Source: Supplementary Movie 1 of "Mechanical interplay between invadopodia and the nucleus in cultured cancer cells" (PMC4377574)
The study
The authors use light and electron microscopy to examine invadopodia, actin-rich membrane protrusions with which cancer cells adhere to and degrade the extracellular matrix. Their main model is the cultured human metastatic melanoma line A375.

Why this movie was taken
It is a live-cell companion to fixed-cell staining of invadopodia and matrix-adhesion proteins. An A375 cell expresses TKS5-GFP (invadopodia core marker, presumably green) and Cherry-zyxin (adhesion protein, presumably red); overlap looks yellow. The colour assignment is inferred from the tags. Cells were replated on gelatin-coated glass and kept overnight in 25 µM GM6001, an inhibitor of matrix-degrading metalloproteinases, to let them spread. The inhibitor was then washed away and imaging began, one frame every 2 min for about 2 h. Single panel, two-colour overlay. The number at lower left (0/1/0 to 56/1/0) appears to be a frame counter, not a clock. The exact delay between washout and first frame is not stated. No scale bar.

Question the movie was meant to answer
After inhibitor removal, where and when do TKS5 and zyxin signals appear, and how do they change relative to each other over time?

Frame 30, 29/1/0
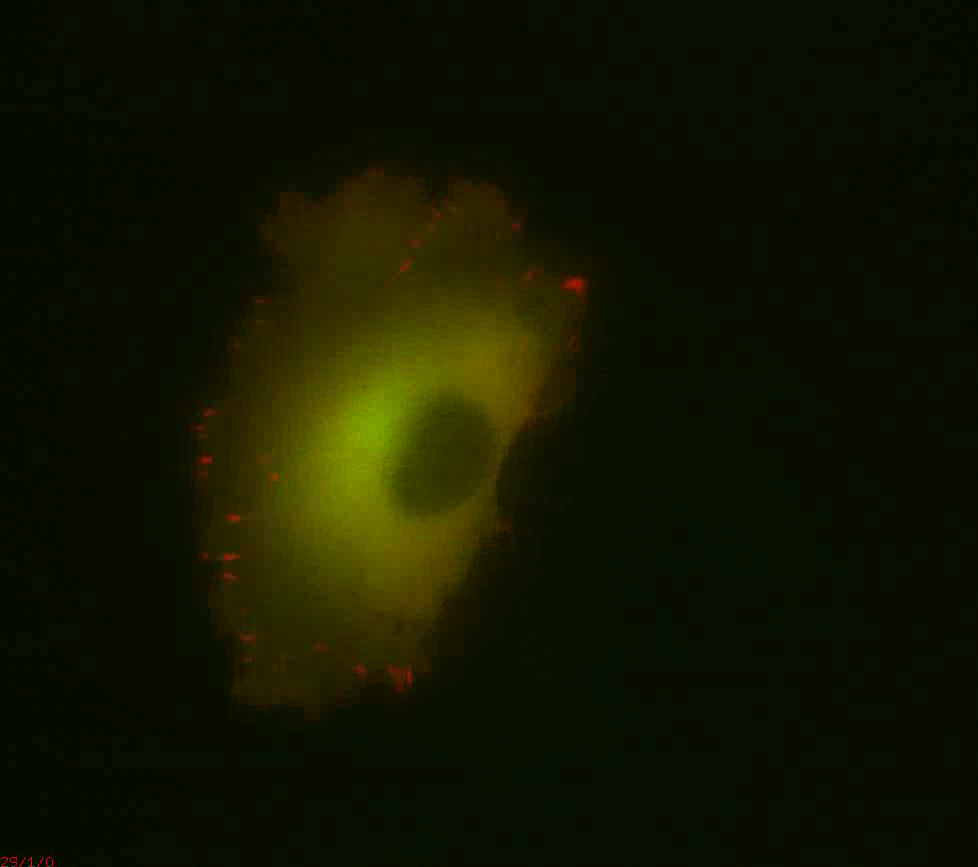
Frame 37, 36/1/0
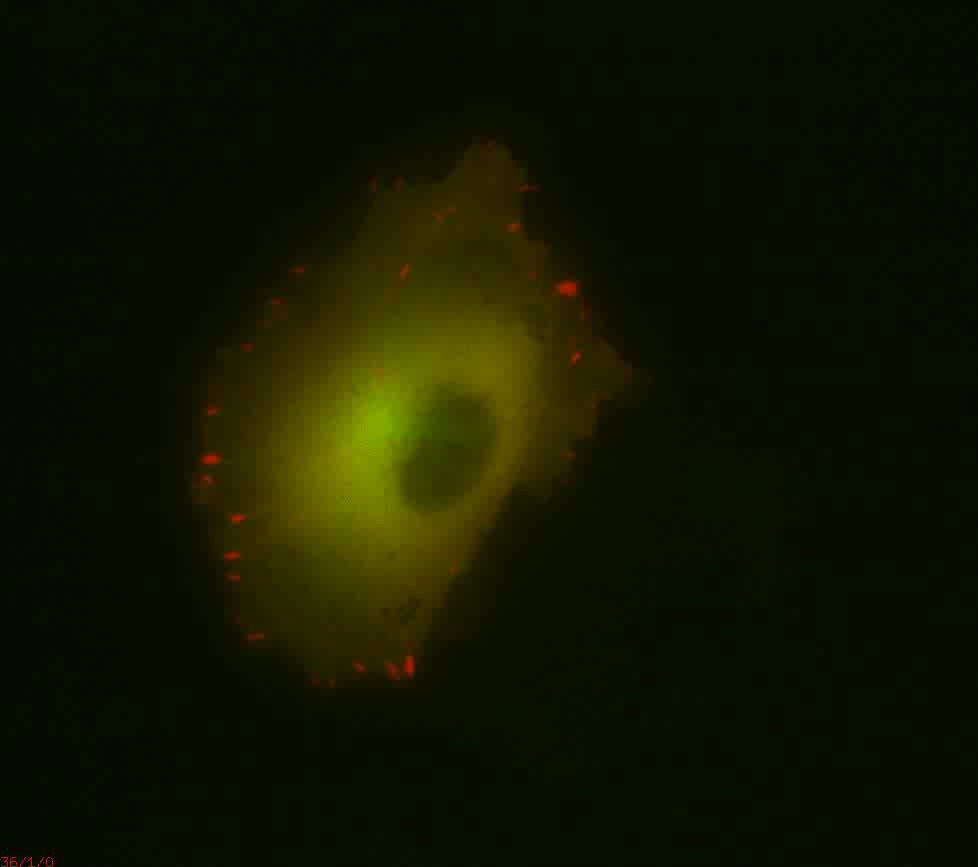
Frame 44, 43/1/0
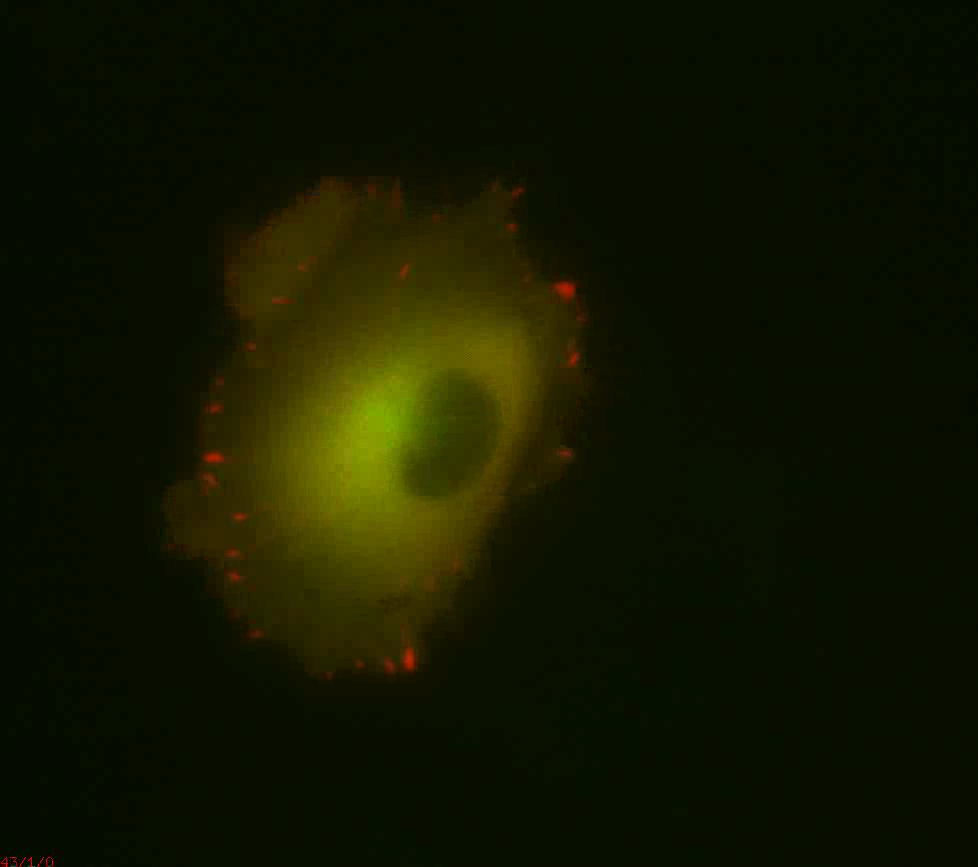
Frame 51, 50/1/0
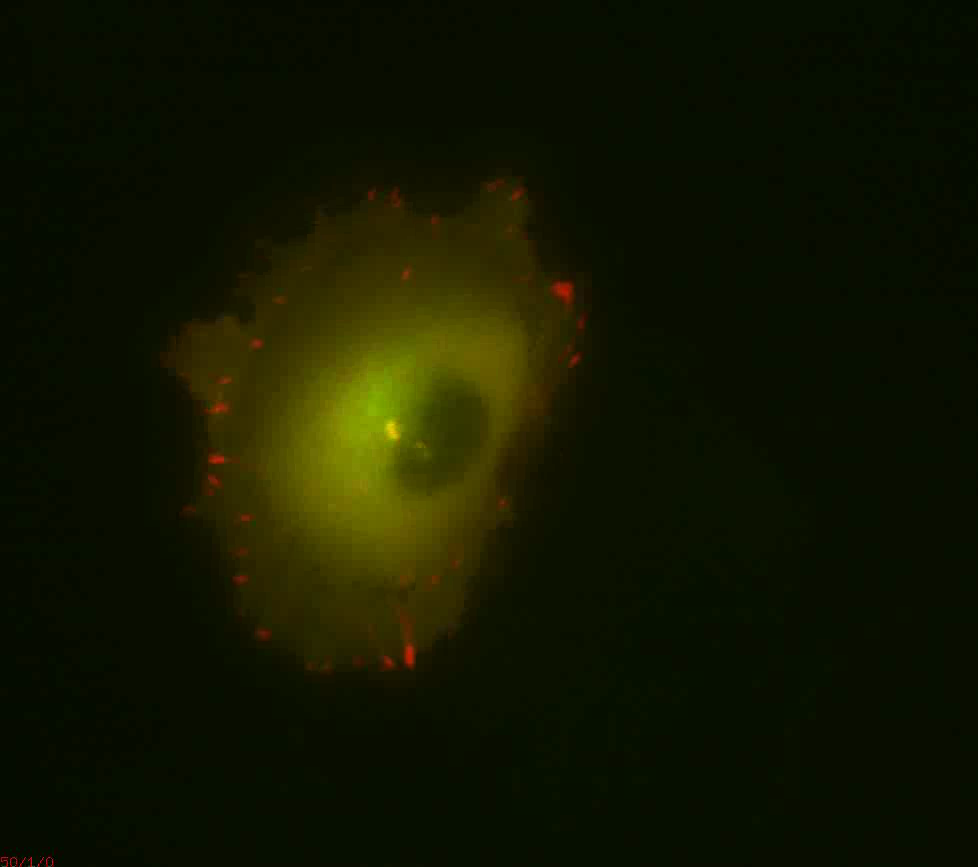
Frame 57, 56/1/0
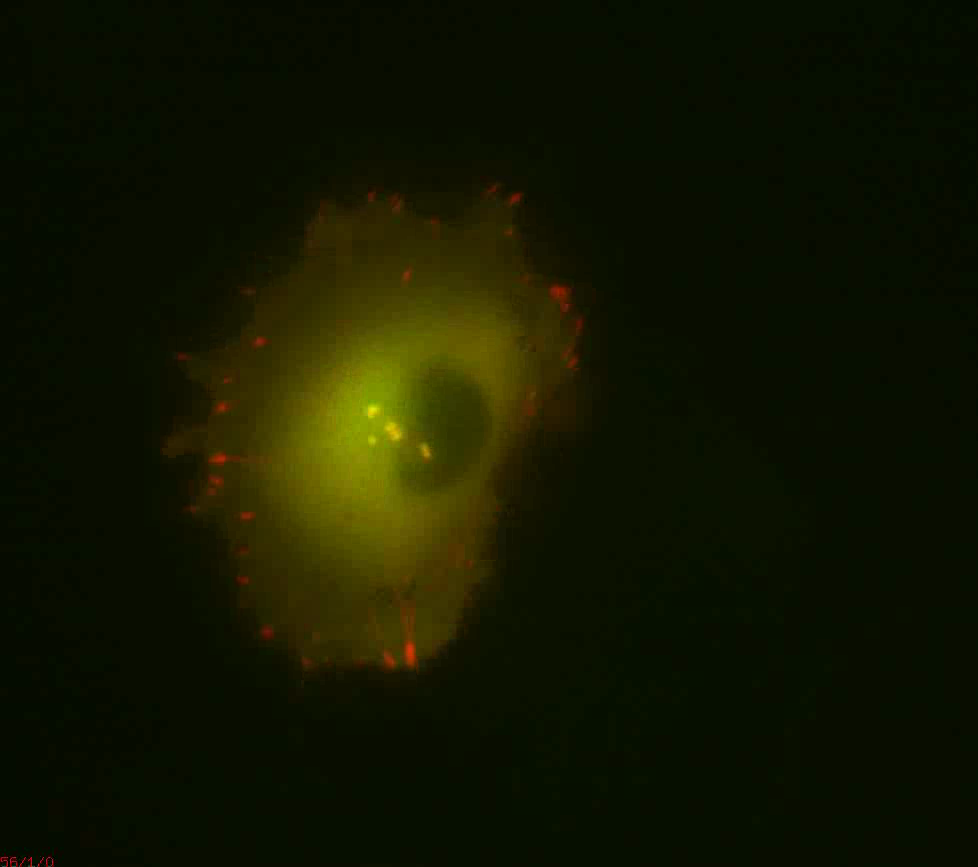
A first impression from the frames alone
Zyxin cycles on and off at a TKS5 site that persists. Frames: the site is zyxin-rich at frame 47, TKS5-dominated at 49, zyxin-rich again at 50-51, TKS5-dominated at 52-53, then rich again by 55-57. It stays in nearly the same place while marginal zyxin plaques remain bright. Established: in other work, adhesion proteins form rings around invadopodial cores, and zyxin responds to tension. Inference: the zyxin layer may be assembled and stripped repeatedly on a longer-lived TKS5 platform, perhaps in cycles of protrusive loading and unloading. This differs from a single core-then-ring maturation. Caveats: only two or three cycles were seen in one cell. Frame 49 also looks blockier, so compression may exaggerate the first drop; the second drop spans two frames.

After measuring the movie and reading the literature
Zyxin pulses on a longer-lasting TKS5 invasion spot
At one of two testable matrix-invading spots in a single melanoma cell, the adhesion protein zyxin fell by about three quarters twice within 20 minutes while the core protein TKS5 dimmed about half as much and stayed visible.

Invadopodia are small, actin-based feet with which cancer cells dig into matrix. In this paper a TKS5-marked core gains an adhesion ring soon after the protease inhibitor is removed, and the ring has faded by about 6 h. The first reader saw something faster: zyxin leaving and returning at a core that stays.

What cannot be tested comes first. There are no raw channels, z-stacks, actin marker, fast sampling or perturbation, and no other movie carries both proteins. Cause and mechanism are therefore open. The count is two complete lows, at one of two evaluable sites, in one cell.

The observation itself holds. At the first perinuclear site zyxin peaks at frame 47, falls 74% by 49, peaks at 51, falls 74% by 53, stays low at 54, then climbs to 57. TKS5 falls 37% and 30%, or 35-42% once the green haze present before the site formed is subtracted, and stays well above that haze. 'On and off' overstates it: a quarter of the zyxin remains and TKS5 dips too.

Could the movie mislead? Colour is coded in coarse blocks. But frame 49 is a keyframe, and the second low lies in the following block. Constant-ratio artificial spots, recompressed at six strengths, gave ratios of 0.56-1.33, against 0.60-1.80 here; the low values alone would be within that error, the full swing is not. Marginal plaques are steady as a group, though some grow or shrink, and sharpness is flat. A small local lift of the membrane remains possible.

The interpretation is weaker. At site 2 both proteins vanish together by frame 52 (red -91%, green -93%) and return together, so a surviving TKS5 platform is not general even in this cell. Site 1 changes between one dot and two lobes; several short-lived cores beside a zyxin-poor one would look similar. Which protein leads depends on the aperture. Force, stripping and reassembly are inference. In movie 8 actin cores fade and re-brighten in place, but together and after drug treatment.

The paper describes transience over hours and cites this movie, but shows no minutes-scale cycling in what I read. The nearest work shows invadopodial force active in cycles of about 7 min, and zyxin fluctuates in dendritic-cell podosomes. Pulses 8 and 12 min apart fit that family. What is left as new is narrow: unequal zyxin and TKS5 changes at one melanoma site. It merits a fast TIRF repeat, not yet a mechanism.

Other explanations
1. Several short-lived invadopodia at one crowded spot (about 23%). FOR: one dot at 45-46, two lobes at 50 and 55-56, split shape at 48, residual green centred 2-3 px higher at 49 and 53-54; site 2 turns over completely. AGAINST: centroids stay within about 2-3 px from frame 46 and green never returns to baseline.
2. Local axial movement or chromatic focus difference (about 9%). FOR: the core extends above the basal ring in Fig. 1B'; no z-stack. AGAINST: plaques and sharpness steady; red falls about 70% even in 10-12 px apertures, where defocused light should largely stay; site 2 is high at 49 while site 1 is low, so not global.
3. Compression or chroma lag (about 5%). FOR: 16-px chroma blocks, frame 48 chroma doubtful, codec errors reach 0.56-1.33. AGAINST: keyframe 49, the second low at 52-54, full swing larger than simulated.
4. Green residue is only perinuclear haze or bleed-through (about 3%). FOR: site 1 sits on a green hump, up to 3240 (10 px) or 4921 (12 px) before it appears. AGAINST: after subtracting it a compact green spot remains and falls only about half as much as red.

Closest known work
Nearest, PMC7065877 (passages read): invadopodial force in UM-SCC-1 cells cycles, with activity lasting 7.2 +/- 4.1 min plus a 43 s oscillation; repeated actin-core growth and collapse is proposed. Same: repeated cycles on this time scale at invadopodia. Differs: force, not zyxin/TKS5; another cell line. 
PMC5062568 and PMC6858452 (passages read): dendritic-cell podosomes; zyxin and vinculin fluctuate at single podosomes depending on myosin IIA; actin and vinculin oscillate together. Differs: podosomes, no TKS5 comparison. Both cite van den Dries 2013, not opened.
PMC10006204 (passages read): melanoma; on disassembly Pyk2 and cortactin but not Tks5 relocate to adhesions; no zyxin cycles.
PMC5413977 (passages read): LPP, a zyxin-family protein, co-localizes with Tks5; no cycling in the passages read.
PMC9953007 (passages read): review from the same department; no cycles in the passages read.
PMC5802837, PMC10202956, PMC5388532: search abstracts only.
Left as new: unequal zyxin and TKS5 changes at one melanoma invadopodial site.

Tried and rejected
Compression as sole cause: disfavoured by keyframe 49, the second low and re-encoding; the first simulation attempt crashed and gave no result.
Global focus drift: rejected.
Bleaching or saturation: red recovers, maximum 240.
TKS5 leading zyxin: convincing by eye, but the loop changes sign with aperture and the 1-frame lag correlation goes from 0.57 to -0.18; not claimed.
Zyxin-selective loss as a rule: contradicted by site 2. Sites 3 and 4 appear only at 56-57 and cannot be tested.
Movies 7 and 8 as replicates: wrong markers, drug present.

